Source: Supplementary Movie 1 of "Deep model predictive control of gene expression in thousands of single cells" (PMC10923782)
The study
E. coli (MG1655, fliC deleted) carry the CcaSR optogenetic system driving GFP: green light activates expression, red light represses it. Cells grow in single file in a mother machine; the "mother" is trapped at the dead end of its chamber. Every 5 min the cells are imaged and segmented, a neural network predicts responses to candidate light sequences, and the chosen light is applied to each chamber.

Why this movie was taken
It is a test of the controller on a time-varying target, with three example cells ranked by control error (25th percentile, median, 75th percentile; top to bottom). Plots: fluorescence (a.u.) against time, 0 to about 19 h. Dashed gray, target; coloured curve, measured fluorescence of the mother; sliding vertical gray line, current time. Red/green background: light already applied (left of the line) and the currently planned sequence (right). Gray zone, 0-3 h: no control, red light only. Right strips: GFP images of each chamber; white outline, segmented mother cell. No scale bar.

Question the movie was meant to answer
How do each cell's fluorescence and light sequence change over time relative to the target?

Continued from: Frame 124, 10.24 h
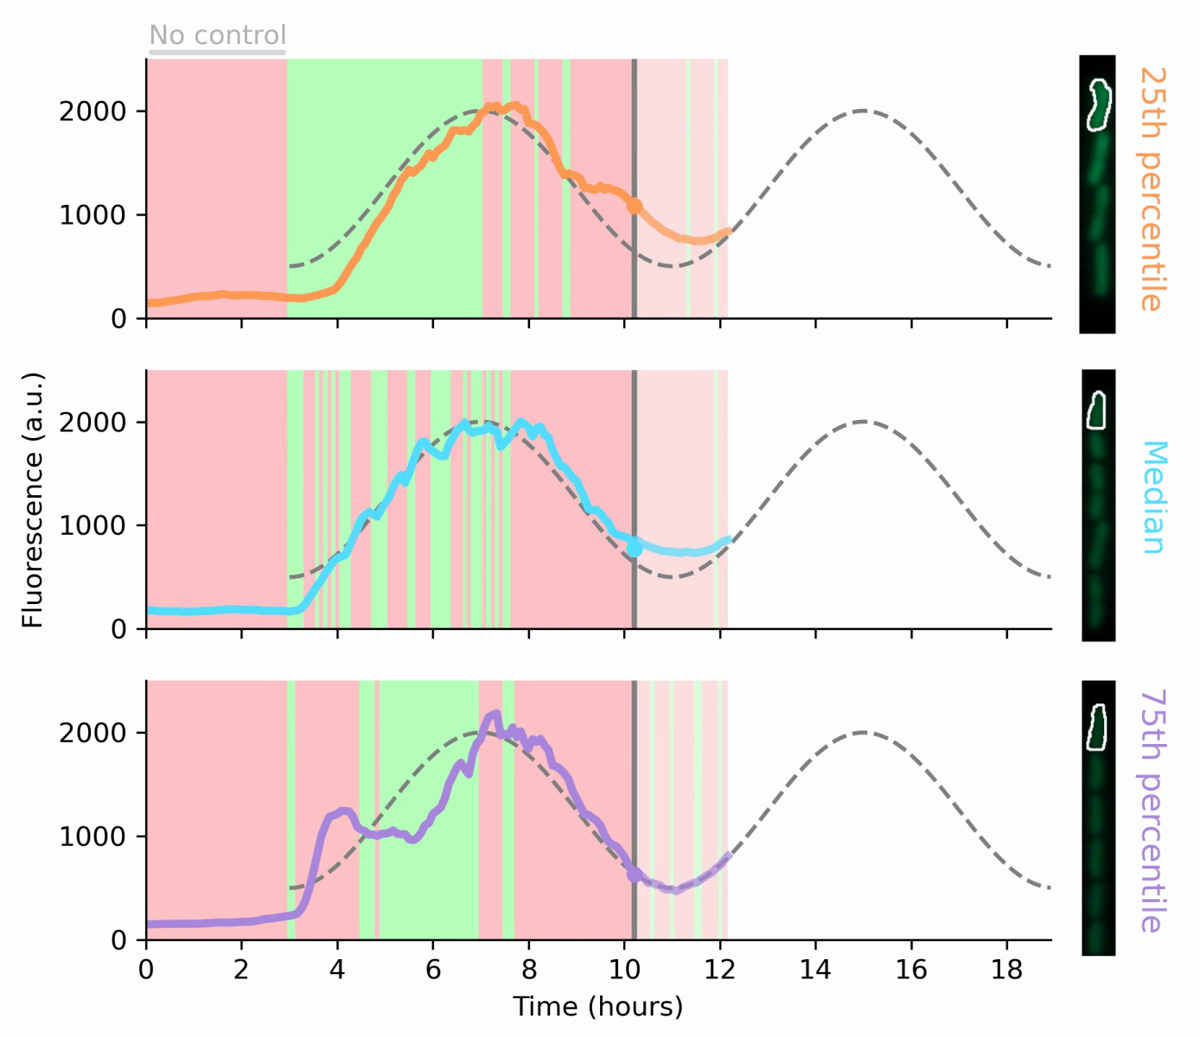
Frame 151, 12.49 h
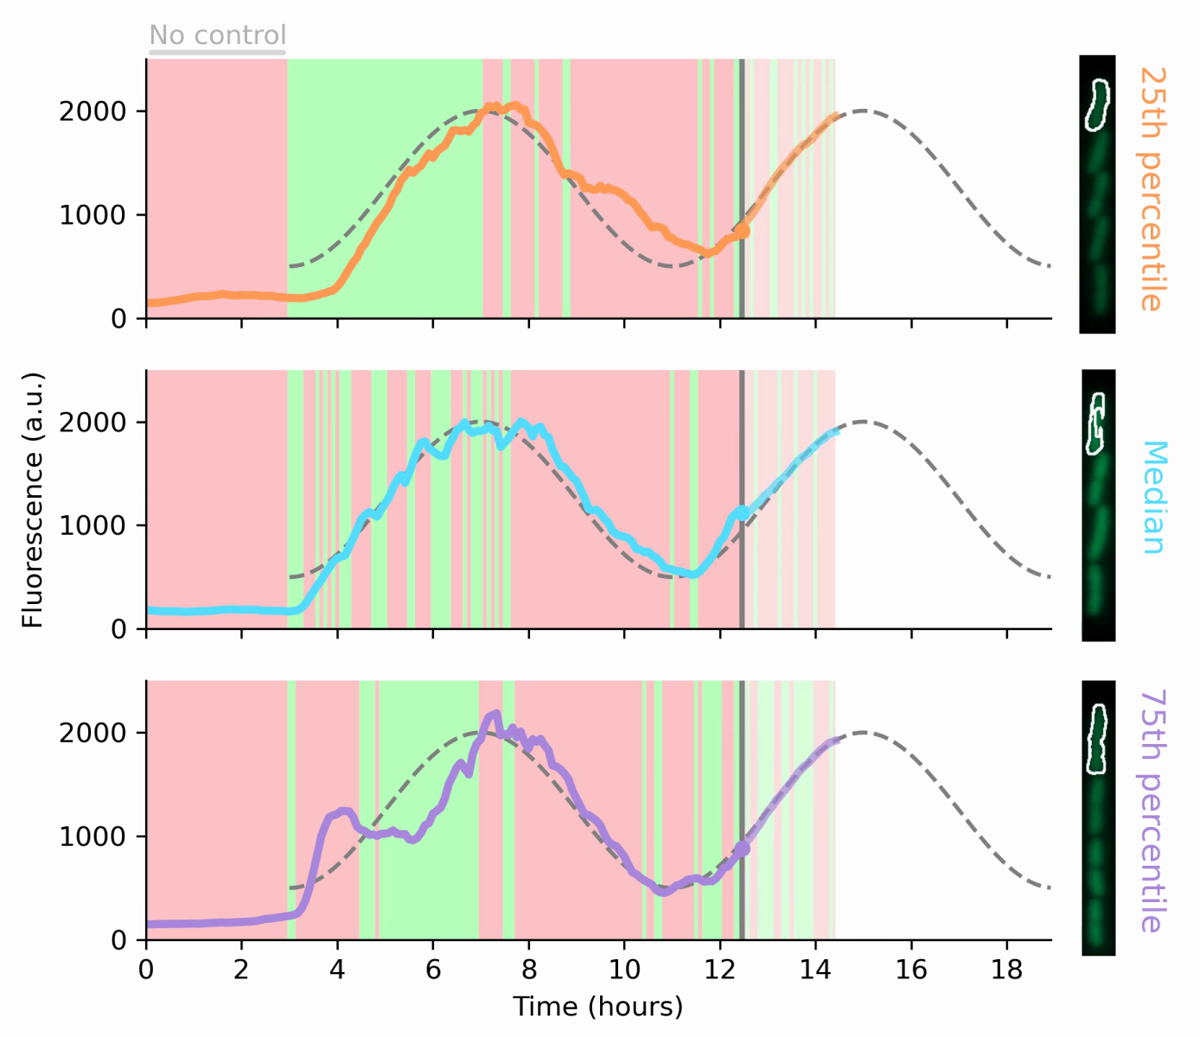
The circuit has turned from dilution back to synthesis, and brief green pulses now suffice to restart it. The median mother reaches about 530 a.u. near 11.4 h, then climbs to about 1130 a.u., above the target, almost entirely under red that follows two short pulses between about 10.9 and 11.5 h. As before, transcripts and maturing GFP probably carry this rise; its chamber-mates brighten too, although its distorted mask makes the last reading less certain.

The 25th-percentile mother falls until about 11.8 h, later than the target's trough. It turns upward roughly 20–25 min after its first pulse near 11.5 h and reaches about 840 a.u. by now. The 75th-percentile mother gains a little after early pulses, stalls near 570 a.u., and rises to about 875 a.u. after longer green starts near 11.6 h.

These prompt restarts, after about three hours of red, show that long repression does not slow the circuit. Variable expression capacity therefore remains the likelier cause of the hour-long lags in the first wave.

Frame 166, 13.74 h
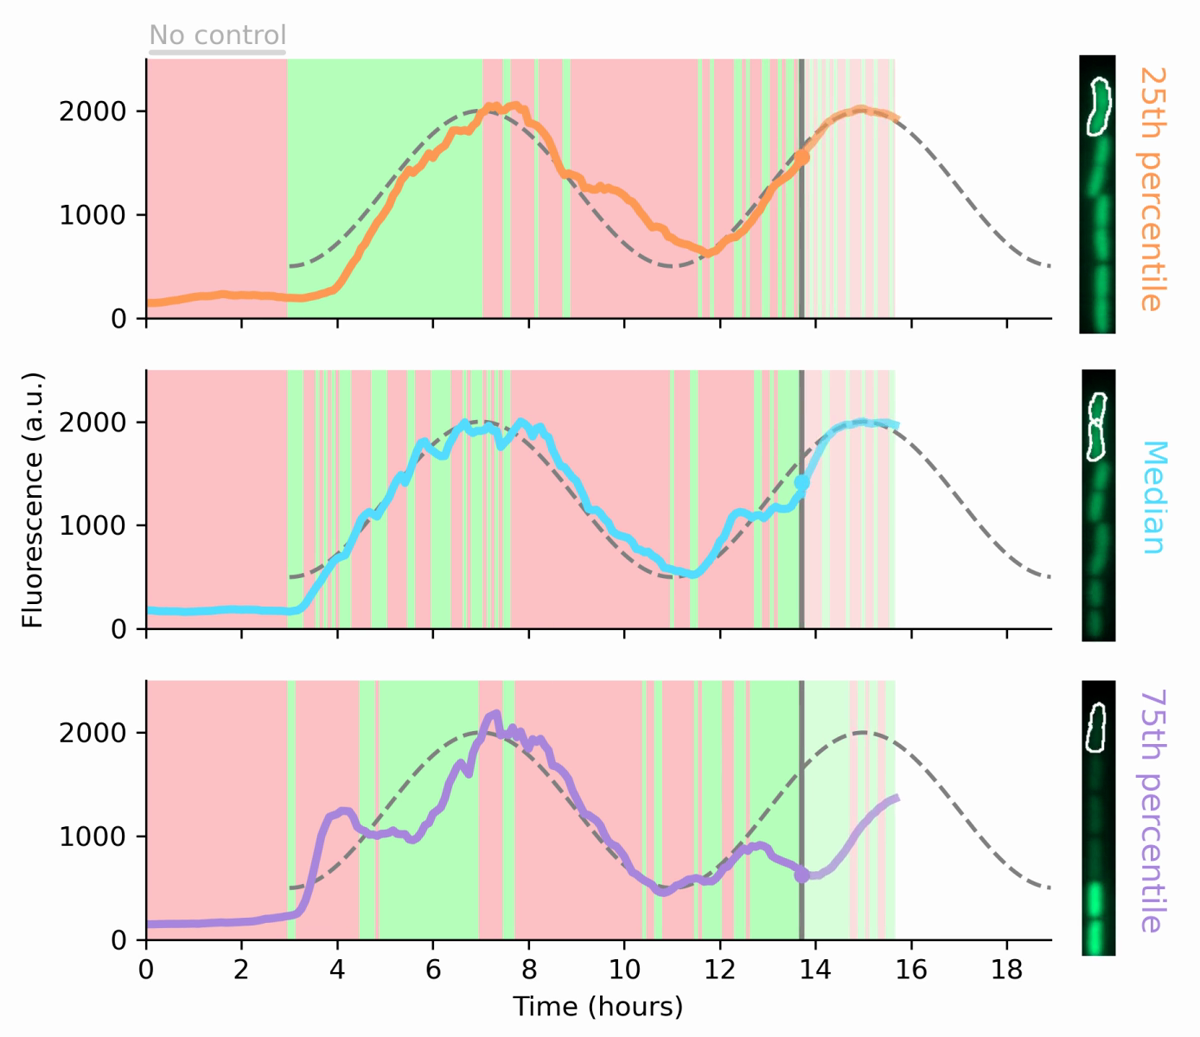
The circuit now loses output in the 75th-percentile mother while green light holds it on. Its GFP peaks near 910 a.u. and falls to about 640 under unbroken green since roughly 12.6 h. The mother keeps elongating and dividing, so dilution outpaces weak synthesis. One division marks where the lineage splits. The daughter released near 12.6 h starts about as bright as the mother, and its two progeny become roughly three times brighter by 13.5 h. The mother and its next daughter, born near 13.1 h, stay dim. Failed illumination is therefore unlikely. Unequal inheritance of gene copies, CcaS or CcaR at that division is plausible, though noise arising afterwards could also separate sisters. In related mother-machine work, plasmid loss caused complete, lasting unresponsiveness (PMC5688142); here output is only weakened. The forecast now reaches only about 1370 a.u.

The 25th-percentile mother climbs from about 840 to 1550 a.u. on alternating pulses, a rise that earlier needed continuous green, so its gain has increased.

The median mother plateaus near 1100 a.u. until about 13.2 h, when output from its earlier pulses probably only matches dilution, then reaches about 1400 after green returns. Clean masks near 1100 support the earlier doubtful reading.

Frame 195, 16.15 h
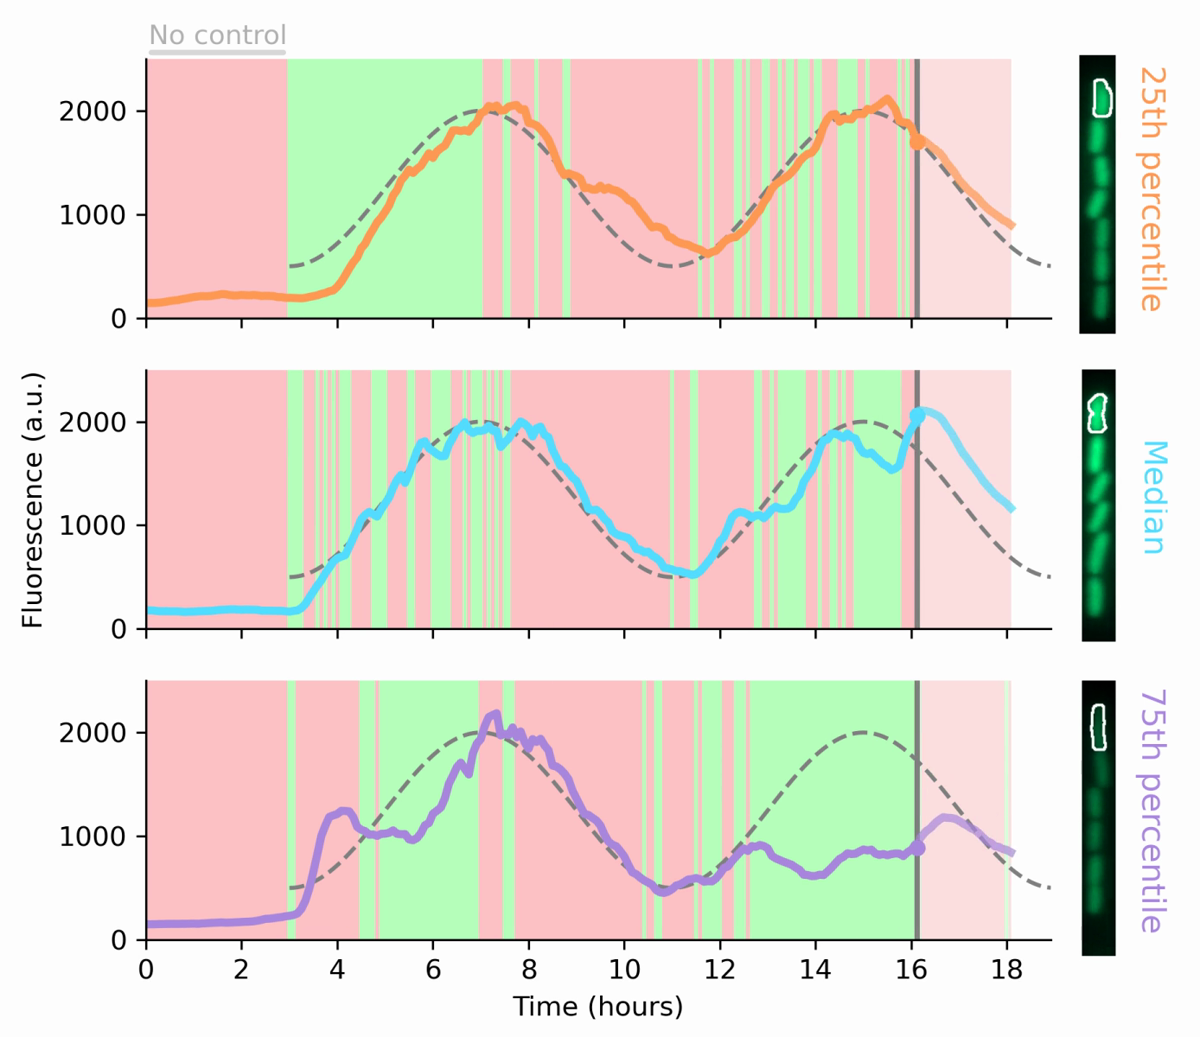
The 75th-percentile lineage remains in a low-output state even though green light has held CcaSR on for over three hours. Its GFP recovers from about 615 to 870 a.u. by 15 h, then levels off while the mother elongates and divides, so synthesis merely matches dilution. The bright cells have washed out, and mostly dim descendants of the mother fill the chamber, with one brighter pair near the exit at about 14.6 h. Such escapes suggest an inherited but reversible shortage. Forecasts repeatedly predict a rise that fails to come, so recent fluorescence does not reveal this hidden loss of gain.

The median mother falls from about 1880 to 1550 a.u. by 15.6 h, although green returned near 14.8 h, then turns up just before red resumes and reaches about 2060, overshooting the falling target. Its nearest kin dim and brighten with it, so the small, lobed masks do not create the change. Cells near the exit, under the same light, show no such surge. Delayed expression alone therefore cannot explain it; the mother's lineage has probably gained responsiveness.

The 25th-percentile mother rises to about 1960 by 14.3 h, peaks near 2110 at 15.5 h and falls to about 1715 under mostly red light, close to target: its synthesis now lags dilution.

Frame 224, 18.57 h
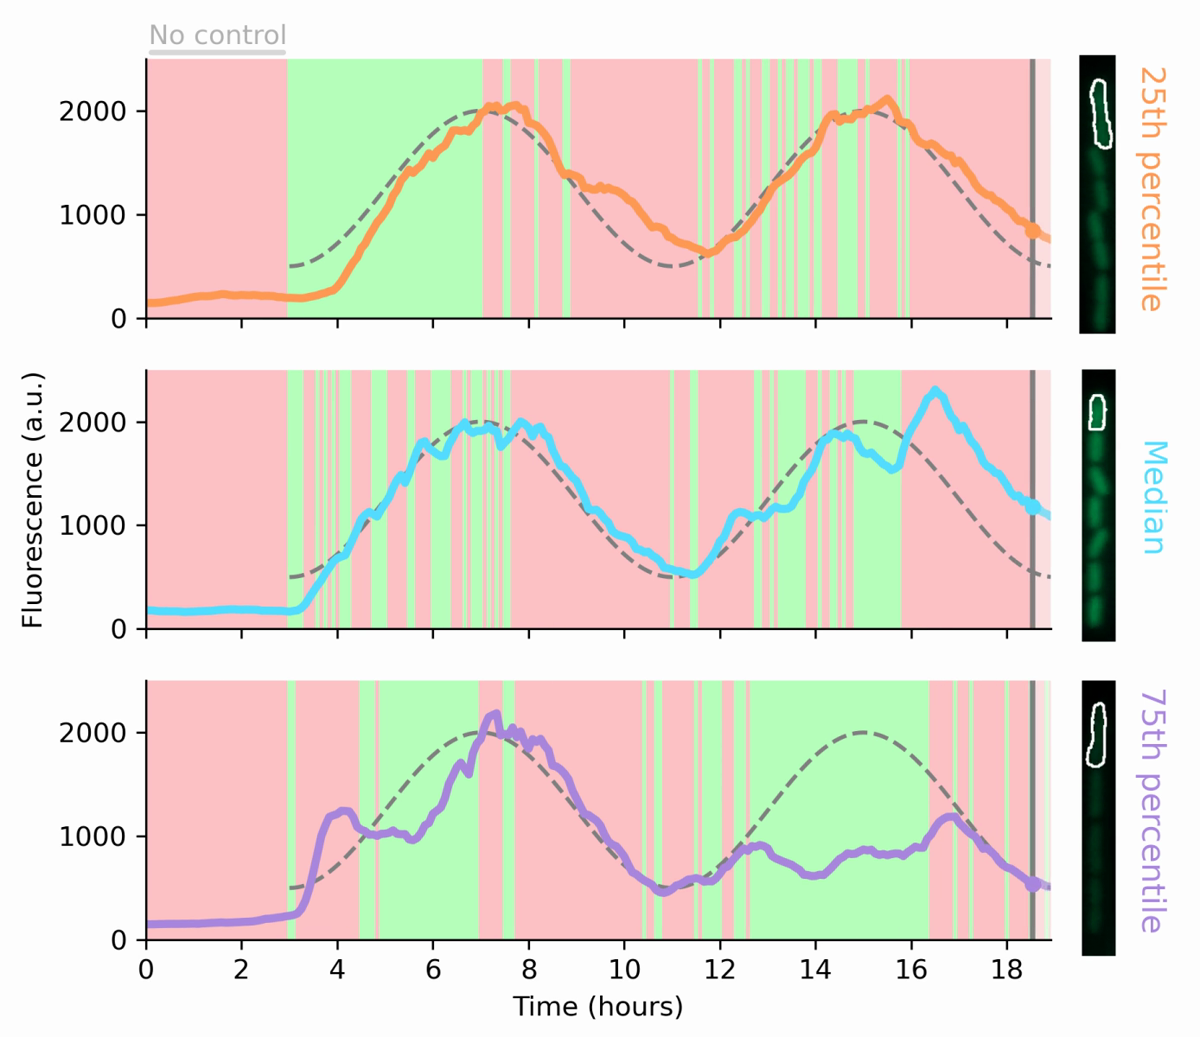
The mothers are back in the dilution phase, and how high each one peaked now largely decides how well it tracks the target. The median mother climbs to about 2300 a.u. at 16.5 h, some 40 min after red began, which carries it well past the falling target. Its bright nearest kin fill the chamber as the dimmer exit cells are pushed out, so the high output is passed down the lineage. It then dims to about 1170 a.u. under unbroken red, while the 25th-percentile mother falls from 1700 to about 850. Both keep growing and dividing about every half hour but halve only every 2 h or so, so residual synthesis probably still slows the loss.

The 75th-percentile lineage partly escapes its low-output state: the mother reaches about 1190 a.u. near 16.8 h, while growing unusually long before a late division at about 17.0 h, and one of its descendants becomes far brighter still. The shortage was therefore reversible, which argues against permanent loss of a circuit gene. This time the rise was forecast. Red from 16.4 h, eased by brief green pulses, then lets it follow the target down to about 540.

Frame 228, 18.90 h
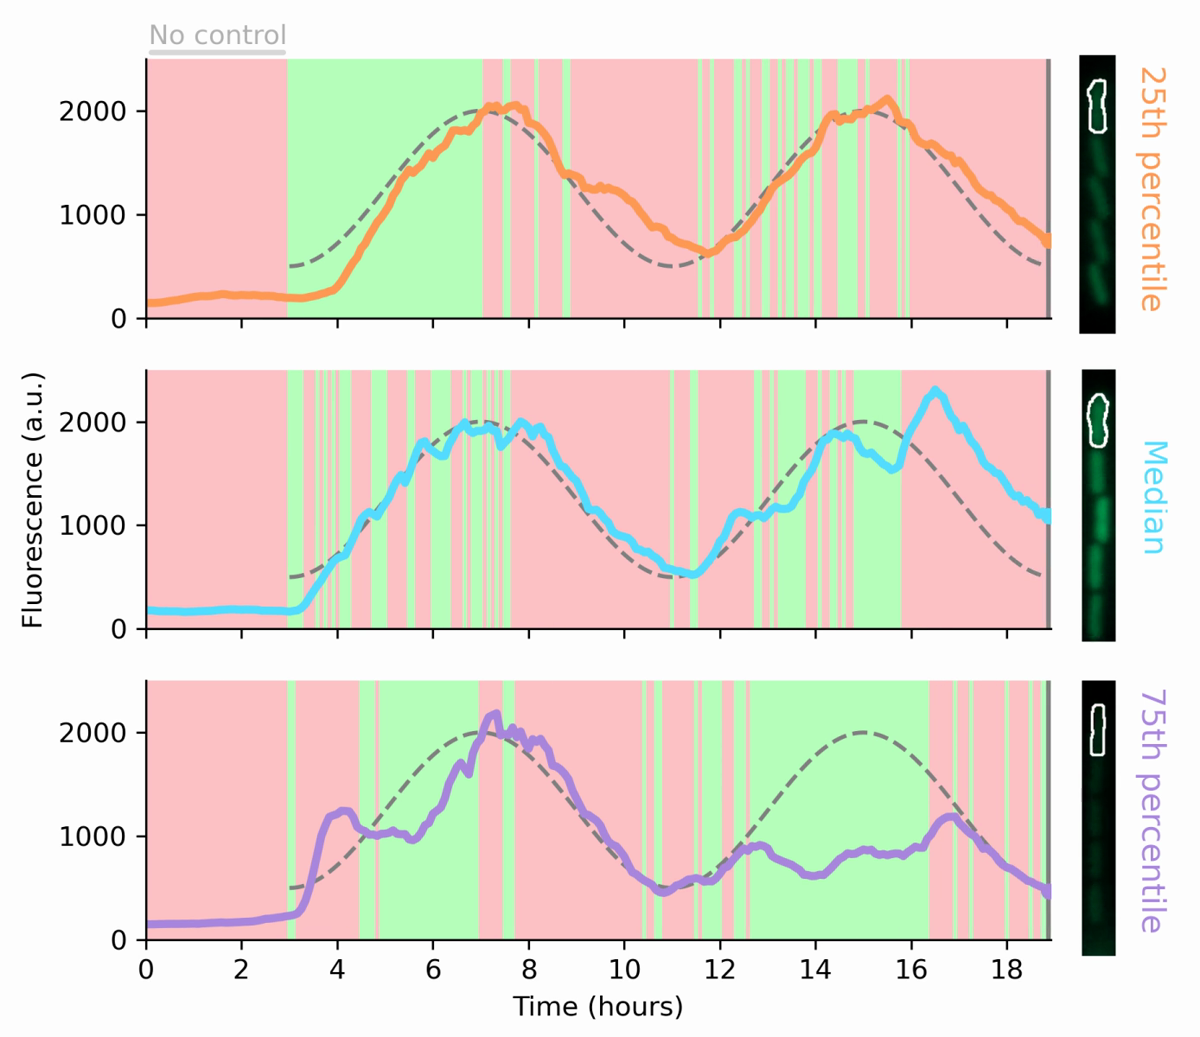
The mothers end the run still diluting out GFP as the target nears its second trough, now spread from slightly below it to about twice its value. The median mother lengthens by roughly half after 18.57 h, yet falls only from about 1170 to 1090 a.u., with a brief rebound on the way. Growth alone should have diluted GFP further, so residual synthesis probably persists after three hours of red, although its lobed mask makes the elongation estimate rough.

The 25th-percentile mother shortens abruptly by 18.65 h without a matching drop in fluorescence, as expected if division partitions GFP and volume together. It then regrows and reaches about 750 a.u.

The 75th-percentile mother divides by 18.90 h and dips to about 470 a.u., just below target, despite late green pulses. Their output may still be delayed, and the run ends before it could show. The asymmetry therefore remains: falling cells are limited by slow net dilution, rising cells by their variable capacity to respond to green.

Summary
CcaSR turns light into transcription: green light promotes GFP synthesis, red stops it, and growth dilutes the GFP already made. From 0 to 3 h, red light holds all three mothers near 150–240 a.u. while they grow and divide. Control then begins, and they respond differently. The 75th-percentile mother overshoots to about 1250 a.u. at 4.2 h and stalls; the median climbs in steps; the 25th-percentile mother lags until about 3.9 h. All reach about 2000 a.u. or more near 7–8 h, then fall under mostly red light to about 450–650 a.u. between 10.8 and 11.8 h.

The second wave separates them. The 25th-percentile mother follows it to about 2110 a.u. at 15.5 h. The median dips, then overshoots to about 2300 at 16.5 h. The 75th-percentile mother stays between about 600 and 900 a.u. from 12 to 16 h despite prolonged green, partly recovering to about 1190 by 16.8 h. All three are dimming at 18.9 h.

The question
The movie answers this clearly for these three cells. The 25th-percentile and median mothers follow the target, trailing it by about 20–30 min overall; the 75th-percentile mother follows the first wave and misses most of the second. Each does so through its own light sequence: the 25th-percentile mother gets continuous green from 3 to 7 h, the median alternating pulses, and the 75th-percentile mother one short pulse before later sustained green (5.66 h). Red dominates the descent (10.24 h). Tracking fails mainly through late onset, slow net dilution, shifts in gain within a lineage (16.15 h) and, at 13.74 h, low response to green; the 18.90 h frame shows the full histories. Changing forecasts show feedback correcting errors, within biological limits. Three cells cannot show population performance, and without open-loop cells the movie only partly shows what feedback contributes.

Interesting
1. Responsiveness changes between sisters. The 75th-percentile mother and a daughter that separates near 12.6 h start alike, yet by 13.5 h that daughter's progeny are about three times brighter under the same light. The mother later recovers partly, so permanent gene loss is unlikely; unequal, reversible inheritance of gene copies, CcaS or CcaR is possible. The pattern is clear, the cause uncertain. Tagged CcaS and CcaR plus a constitutive reporter would separate circuit loss from general expression loss.

2. GFP halves in roughly 1–2 h under red, although the mothers divide about every 35 min and elongate at about 1.2 per hour, close to the typical growth rate in another movie of this study. Slow growth therefore does not explain the slow fall. Residual synthesis, slow GFP maturation or activation of CcaS by imaging light could. Stopping translation, or varying how often red-lit cells are imaged, would separate these.

3. The 75th-percentile mother surges after about 10 min of green at 3 h, yet takes about an hour to respond to sustained green from 4.5 h. CcaSR switches within minutes in other E. coli (PMC5007438), and the mothers restart promptly after three hours of red near 11 h, so a hidden cell state is likelier than a slow light sensor. One cell makes this tentative. Repeating identical pulses without feedback across many mothers, while measuring mRNA and growth, would test it.

